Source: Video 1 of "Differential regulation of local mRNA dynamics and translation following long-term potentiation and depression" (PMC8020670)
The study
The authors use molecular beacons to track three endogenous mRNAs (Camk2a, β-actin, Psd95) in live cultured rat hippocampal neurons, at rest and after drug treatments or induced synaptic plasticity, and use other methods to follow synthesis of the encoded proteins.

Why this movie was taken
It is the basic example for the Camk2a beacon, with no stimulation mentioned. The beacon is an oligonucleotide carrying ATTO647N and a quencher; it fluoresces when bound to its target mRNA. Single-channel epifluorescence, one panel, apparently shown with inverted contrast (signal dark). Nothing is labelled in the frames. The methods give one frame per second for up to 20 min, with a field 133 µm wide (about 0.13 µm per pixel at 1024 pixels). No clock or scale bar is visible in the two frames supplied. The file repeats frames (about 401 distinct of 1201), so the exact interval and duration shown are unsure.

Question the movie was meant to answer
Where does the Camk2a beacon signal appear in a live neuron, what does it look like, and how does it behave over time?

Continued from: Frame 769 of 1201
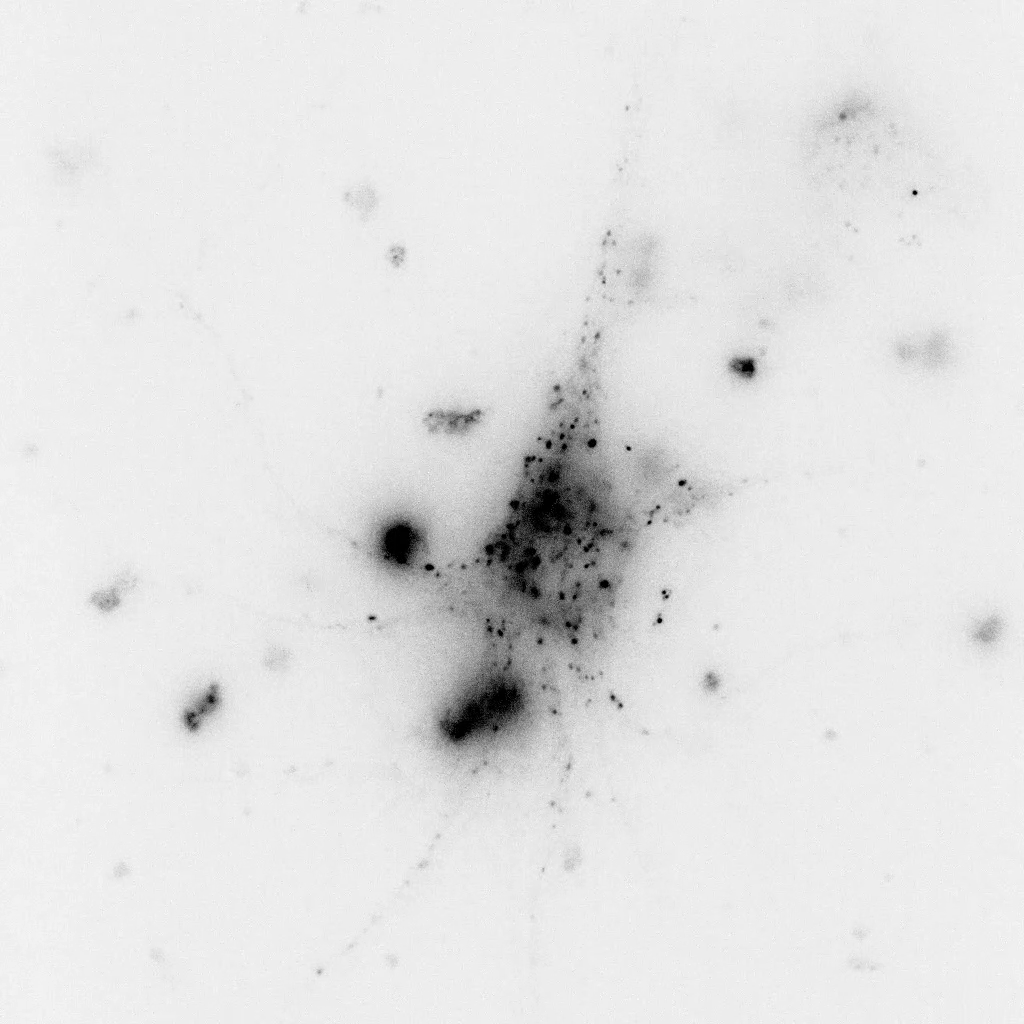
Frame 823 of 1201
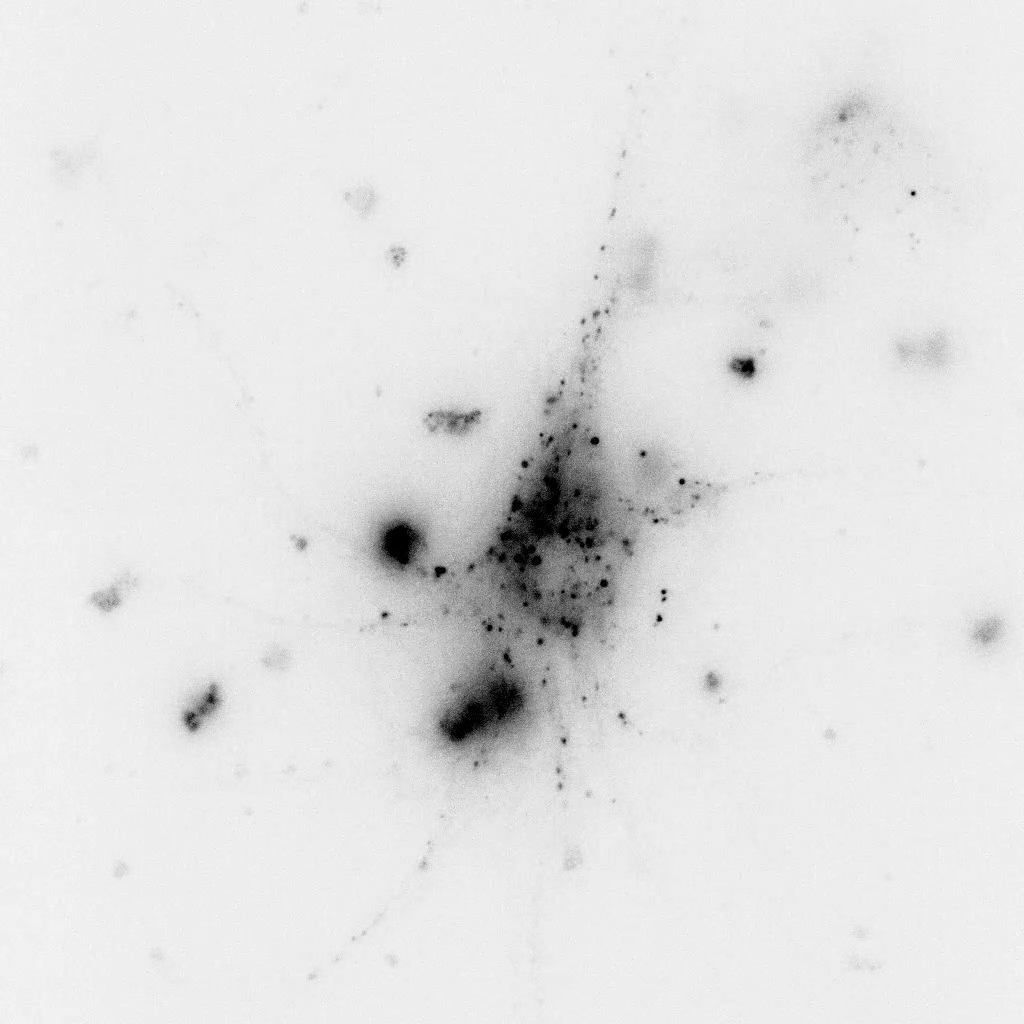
The neuron mostly moves its Camk2a granules in short, separately timed steps this time, with docking soon after each. The spot beside the main dendrite's base waits, then steps about 2 µm farther from the dendrite and stops. Near the round mass, the prominent spot moves just over 1 µm toward the soma early and then parks. Brief motor engagement followed by recapture fits both.

Beneath the soma, the granule already on its way in completes its retreat first, by another 5–6 µm, probably on dynein, and merges with puncta closer to the cell. In the next process, the pair resolves into one prominent spot that edges 1–2 µm outward. In the thin process near the round mass, the solitary spot moves inward, slips back and moves inward again, each by 1–1.5 µm, as alternating kinesin and dynein, or an elastic tether, could produce.

The main dendrite spreads puncta into a longer distal file, while the opposite process gains small puncta linking its docked spot to the soma, perhaps by export or better focus. Within the soma, a paler patch ringed by puncta becomes clearer, possibly the nucleus excluding granules. The row beside the soma barely changes.

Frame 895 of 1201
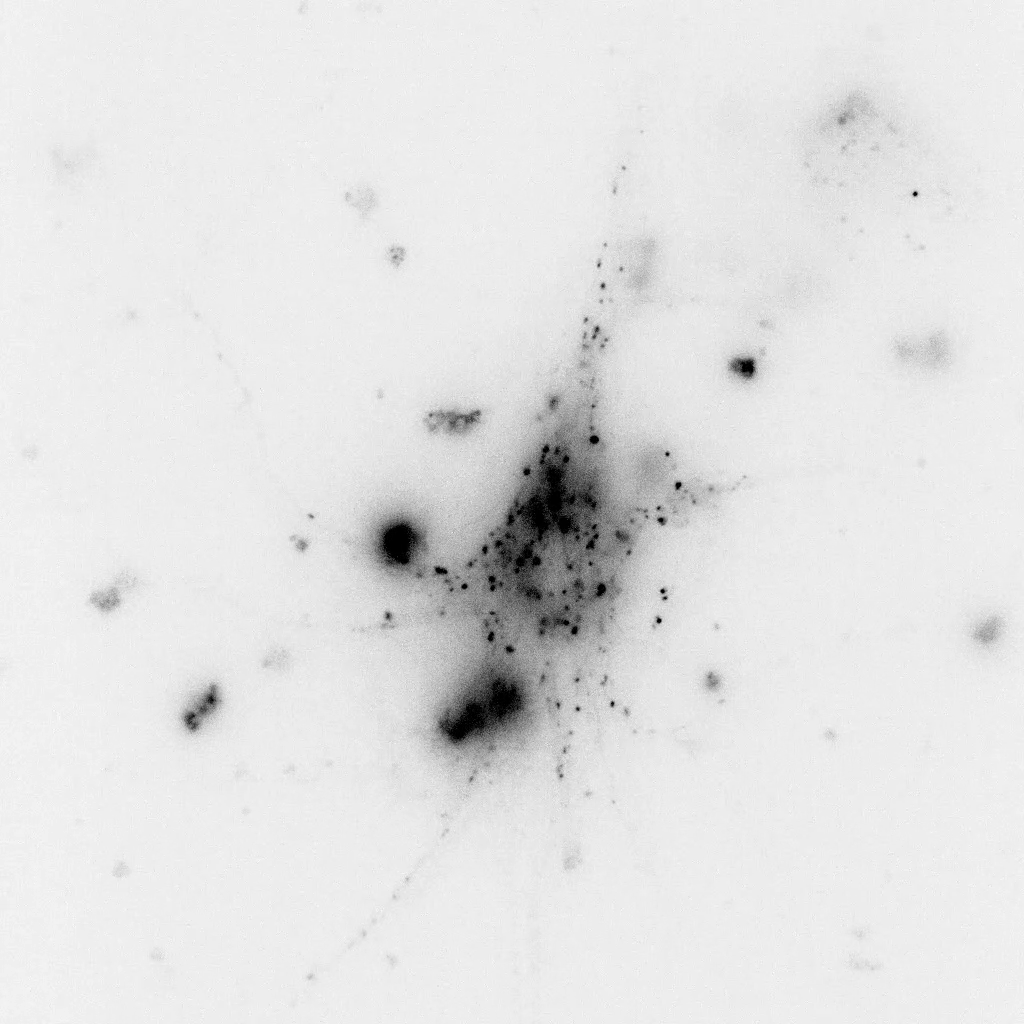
The neuron steps a Camk2a granule again in the direction of its last move. The spot beside the main dendrite's base waits briefly, shifts about 3 µm farther from the dendrite early on, then holds still. Two separate steps the same way, each ending in a pause, suit repeated engagement of one motor with docking between, rather than a tether pulling it back.

Beyond the round mass, a granule emerges from the mass's far edge late in the interval, hesitates beside a fainter punctum, and then runs outward, 8–9 µm in all, to stop about where the earlier fast runner had docked. Kinesin probably carried it out along the same process. On the soma side of the mass, the parked signal elongates early and then opens into several puncta leading toward the soma, probably co-docked granules separating or others arriving.

The main dendrite keeps exchanging puncta at similar total coverage, and a fine file now runs down to the large spot at its base, perhaps along a shared microtubule track. That spot, the row beside the soma and the solitary spot in the neighbouring thin process stay parked. The paler somatic patch persists, mildly supporting a nucleus.

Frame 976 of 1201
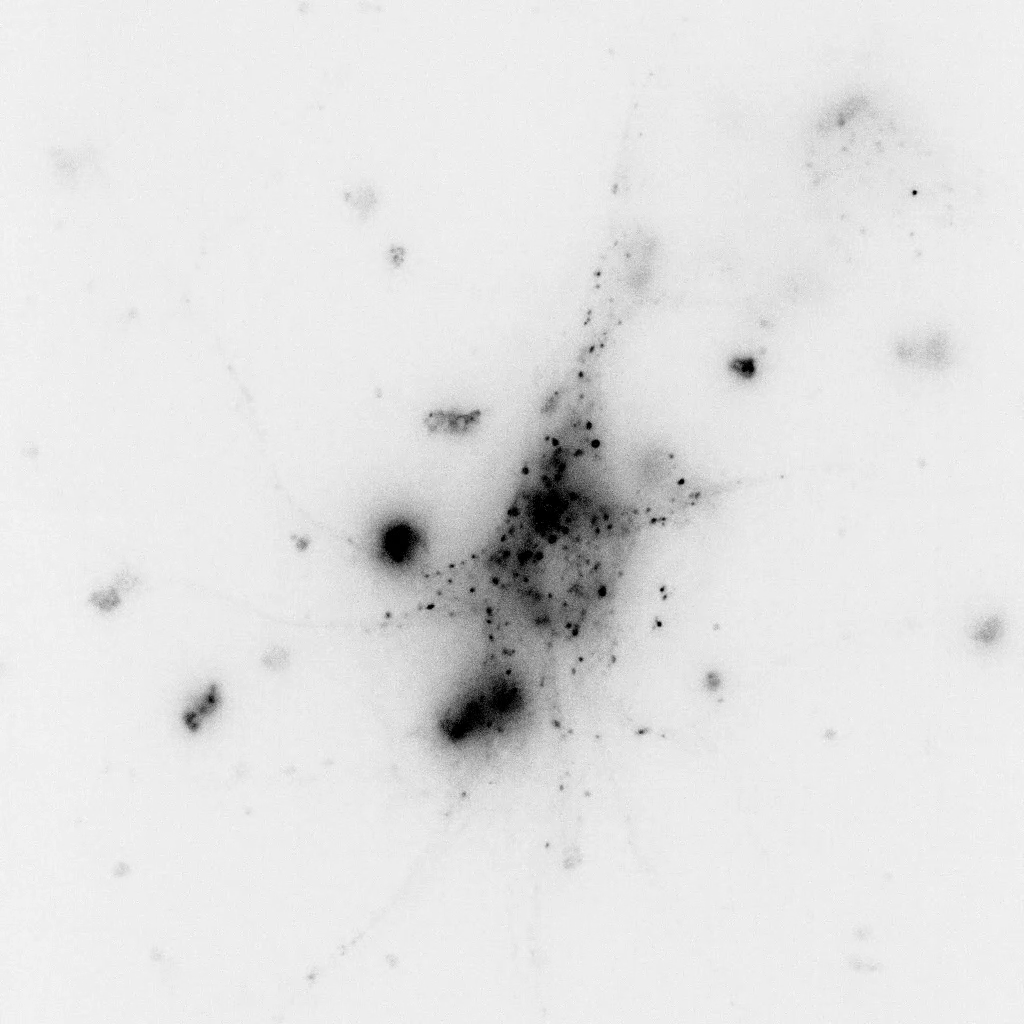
The neuron takes back the Camk2a granule it had just sent past the round mass. The spot beyond the mass wavers by about 2 µm early on, then moves 8–9 µm back toward the cell and is lost at the mass's edge before mid-interval, probably through dynein-driven reversal. It had stayed out only briefly, so reaching a former docking place does not guarantee capture there. The larger puncta on the soma side also shift inward. By the end, a fine file of small puncta lies there, and a prominent spot appears in the neighbouring process, possibly by crossing between branches.

Beneath the soma, a prominent spot does the opposite after a long wait. It holds roughly still for well over half the interval, then moves about 5 µm farther from the cell body, caught partway, which fits a tethered granule engaging an outward motor, probably kinesin. It appears elongated at the end, so it may still be moving.

A smaller granule briefly meets the large spot at the main dendrite's base and then separates by about 2 µm, so contact does not guarantee capture either. The row beside the soma stays parked.

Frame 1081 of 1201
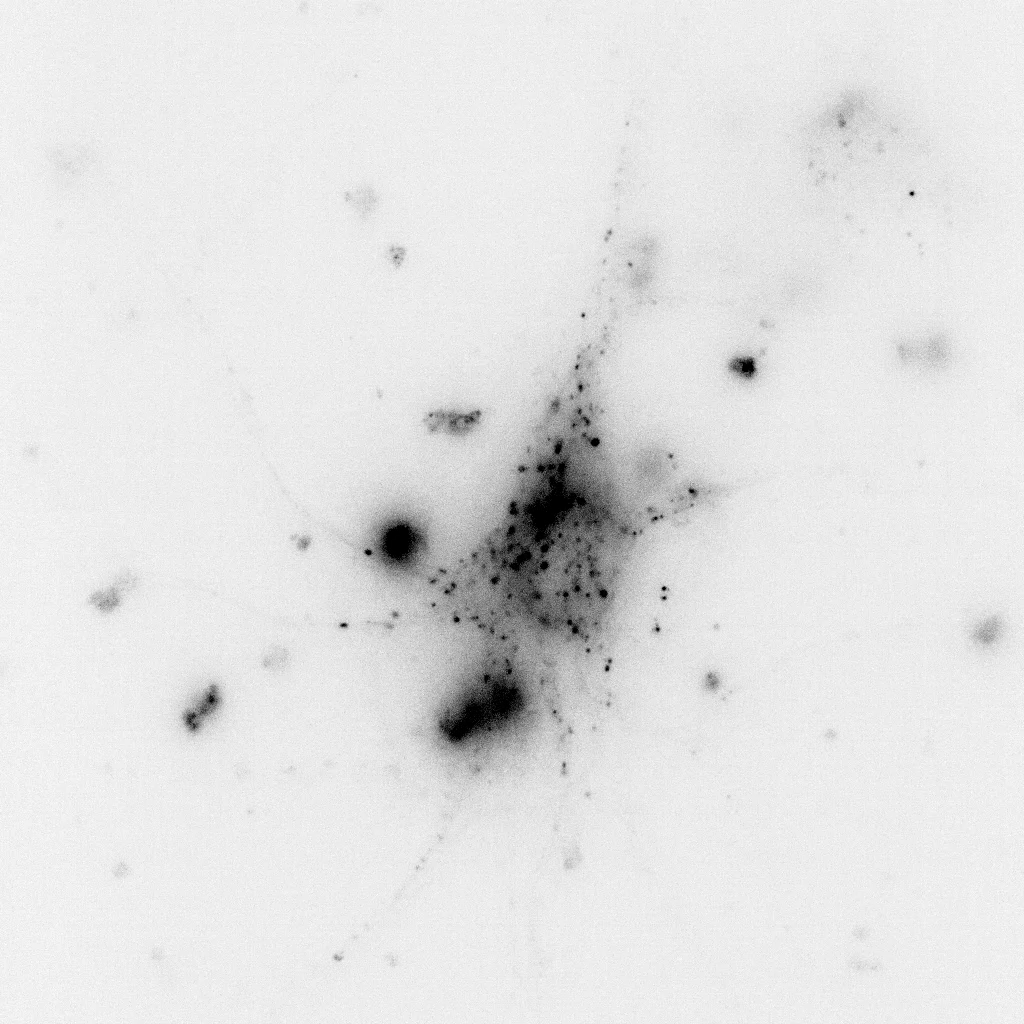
The neuron makes its longest Camk2a delivery so far, down the long process below the soma. At the very start a bright granule leaves the soma end of that process and runs about 25 µm outward in one sweep, early in the interval. It stops beside the spot long parked near the far end, which shifts about 2–3 µm inward as it arrives, and a bright spot stays docked there. A straight run of this length with an abrupt end fits kinesin transport into a site that already retains a granule.

Below the round mass, a prominent spot waits, runs outward by about 16 µm, falls back about 7 µm, then advances again by about 3 µm and parks. Alternating motors fit, as does recoil on an elastic tether. Beneath the soma, the spot that had stepped outward returns about 5 µm early, pauses, then retreats in steps to end roughly 9–10 µm nearer the cell body, probably on dynein. Another spot comes out at the far edge of the mass early on and stays.

The opposite process shows only an early outward step of about 2 µm, while the row beside the soma and the main dendrite's basal spot stay parked. Transport therefore remains independent from granule to granule.

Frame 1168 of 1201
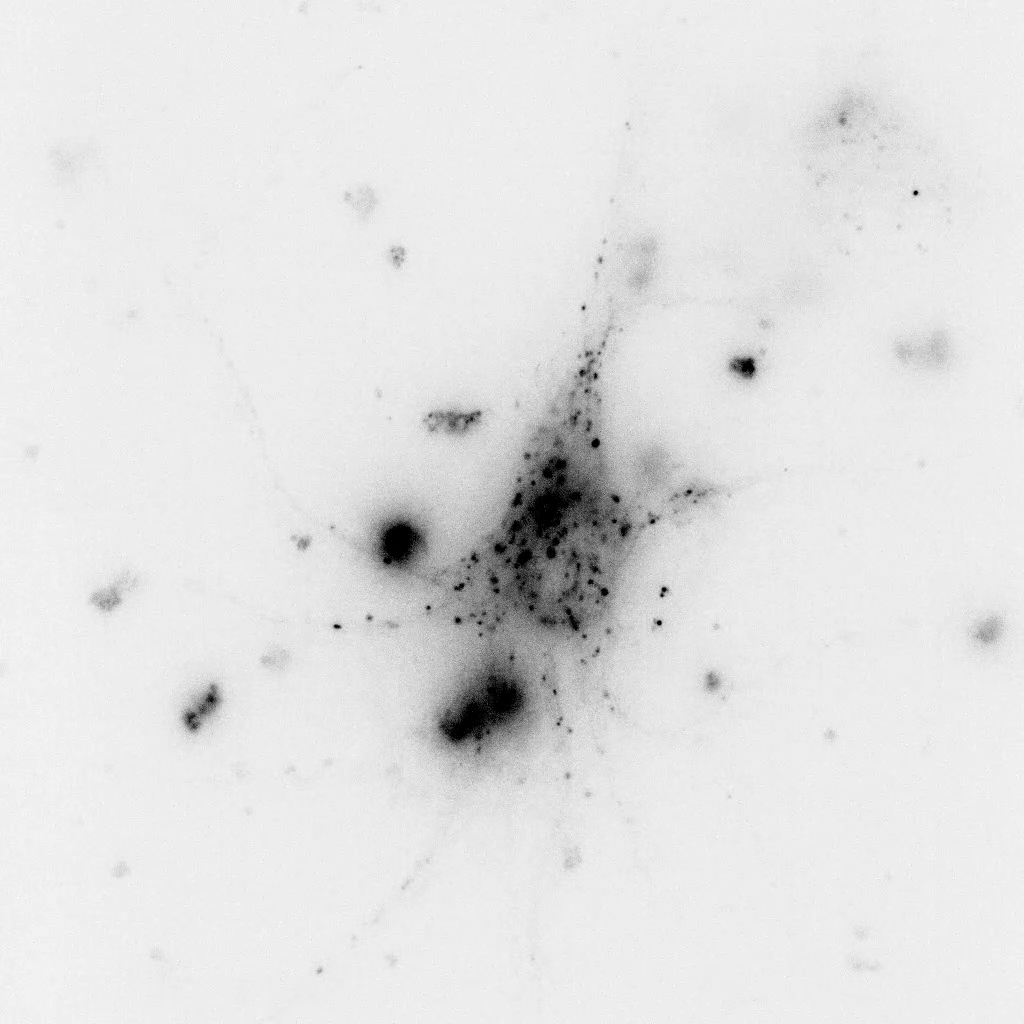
The neuron reels in a Camk2a granule from the far docking site in the long process while its partner stays. Early in the interval one spot separates there and moves about 17 µm toward the cell body, with one slip back of about 4 µm on the way, before it joins puncta in the proximal part. A net withdrawal broken by a reversal suits dynein winning against kinesin on the same cargo. The partner waits through most of the interval, then steps about 3 µm outward at the end, so two granules that shared a site leave in opposite directions.

The spot at the far edge of the round mass stays put briefly, then shifts about 3 µm back toward the soma and parks against the mass. Puncta between the mass and the soma end a few micrometres nearer the cell body, though individuals cannot be matched. Beneath the soma, the prominent spot slips 3–4 µm inward late and merges with the soma's edge. The recent runner below the mass barely moves, so it has docked.

The main dendrite regroups puncta into a tight cluster without clear net flow. The row beside the soma and the dendrite's basal spot hold still, and puncta still ring the paler somatic patch, consistent with a nucleus.

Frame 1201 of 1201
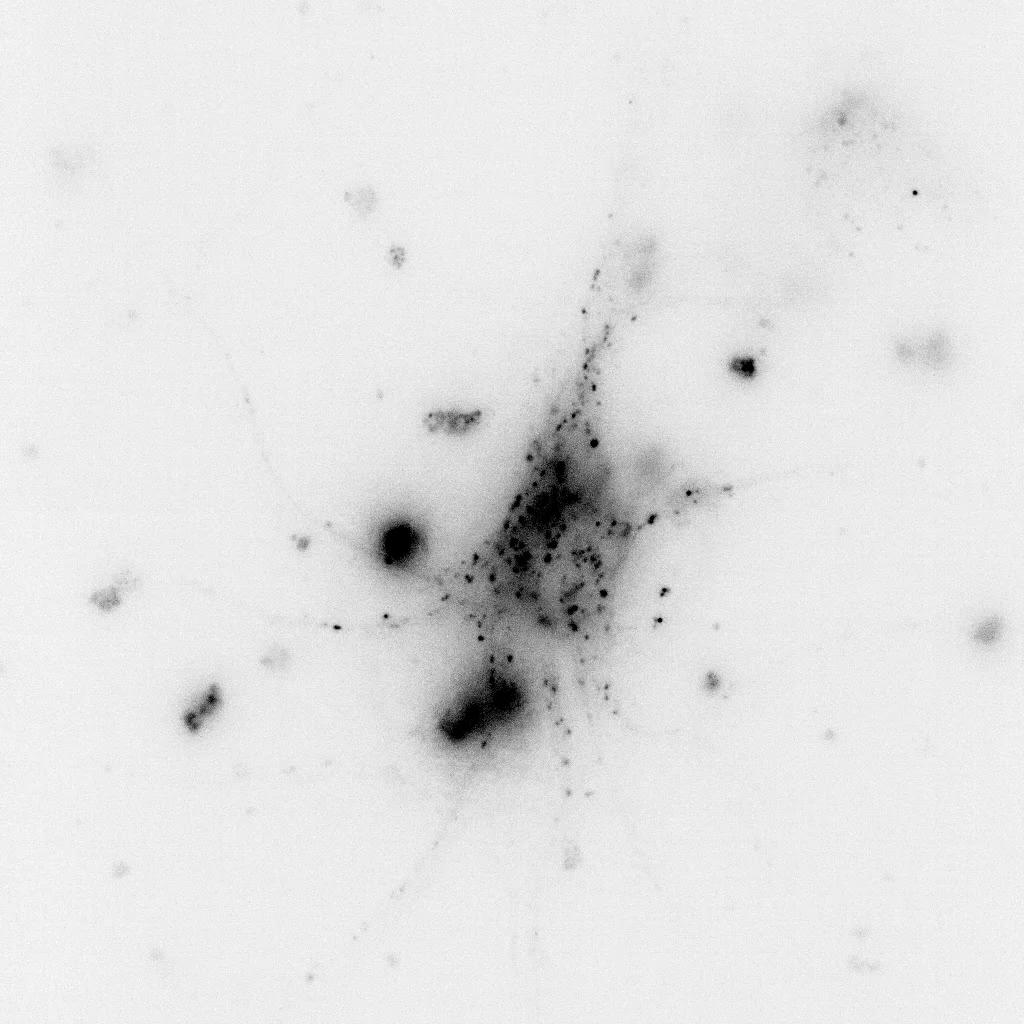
The neuron is still moving Camk2a granules outward in the process opposite the round mass. A punctum just beyond the docked spot there creeps steadily out and ends about 5 µm from it, having covered roughly 3–4 µm within the interval, while the docked spot keeps its place. Slow kinesin-driven movement fits. Puncta also thicken late into a file linking this process to the soma edge, by further arrivals or by rising into focus.

Beyond the round mass's lower side, the recent runner stays docked while a smaller spot behind it moves about 2 µm toward the soma. In the long process, the leading spot ends just over 1 µm farther out. The main dendrite's tight cluster loosens into a file, again a transient grouping. Puncta now cross part of the paler somatic patch, so my nucleus reading holds only if they lie above or below it.

The row beside the soma and the dendrite's basal spot stay put. Across the movie, this resting neuron shows long pauses, short reversible steps and occasional runs of 10–25 µm in both directions, without clear net flow, although some bright spots may be lysosomal beacon rather than mRNA.

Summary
The neuron keeps Camk2a mRNA in puncta, probably RNA-protein granules, throughout the soma and along several processes. Frame numbers serve as times because the interval is uncertain. From frame 1, puncta fill the soma and main dendrite and thin out in finer neurites. Many wait, take steps of 1–5 µm and stop, as expected if motors repeatedly engage and release a tethered cargo. Against this background single granules make longer runs in both directions. Outward ones include 8–9 µm in the main dendrite (frames 1–34), 11–12 µm in the long process (328–406), about 20 µm past the round mass (406–454), 17 µm beneath the soma (706–769) and 25 µm in the long process (976–1081). Inward ones include 10 µm (34–103), some 25 µm in two runs beneath the soma (283–406), 12 µm in the opposite process (640–706) and 17 µm in the long process (1081–1168). Many runs are undone: the 20 µm runner was drawn back at 562–640, and the 25 µm run was followed by a withdrawal from the same site. Neighbouring granules behave independently. By frame 1201 the overall distribution resembles the start, with no clear net flow. Kinesin and dynein are inferred.

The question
The movie answers this largely. The Camk2a beacon signal appears as discrete puncta of varied brightness over a somatic haze, dense in the soma and main dendrite and sparser in thin processes (frames 1, 241, 502, 823, 1201). It shows long pauses, short reversible steps and directed runs, best seen at 178–241, 283–454, 706–769 and 976–1168. Runs, rests and reversals like these are known for other dendritic mRNAs [PMC6639396; PMC10946522]. Net direction, speed and the moving fraction are not settled, because puncta crowd together, leave focus and lack reliable timing. Specificity is supported by the authors' GFP beacon movie, where the soma is mostly haze and most spots stay fixed; it uses another dye and another cell, so it does not prove that every spot here is Camk2a mRNA. The moving puncta are the safest to read as mRNA, and the immobile ones the least.

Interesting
1. In the row beside the soma, one site stays occupied from frame 1 to the end while granules join (178–241, 283–328) and leave (406–454, 640–706). It may be a local tether, perhaps near a synapse or organelle. Moderately sure; test with synaptic and mitochondrial markers, tracking, and actin disruption.

2. The large round spots at the main dendrite's base and in the lower soma shift only about 1 µm, while small puncta nearby relocate. They may be lysosomes holding beacon, or large anchored granules. Confident about the immobility, unsure of the cause; test with LysoTracker, a scrambled beacon and Camk2a FISH after imaging.

3. Granules crowd together, then separate again (502–562, 640–706), a traveller can slide past a parked one (283–328), and one meets the basal spot and leaves (895–976). They may share a tether without coalescing, although spots closer than the optical limit can look merged; the authors label one such meeting in another movie a Camk2a–Camk2a fusion. Low to moderate confidence; test with two-colour beacons, super-resolution and an RNA-binding protein marker.

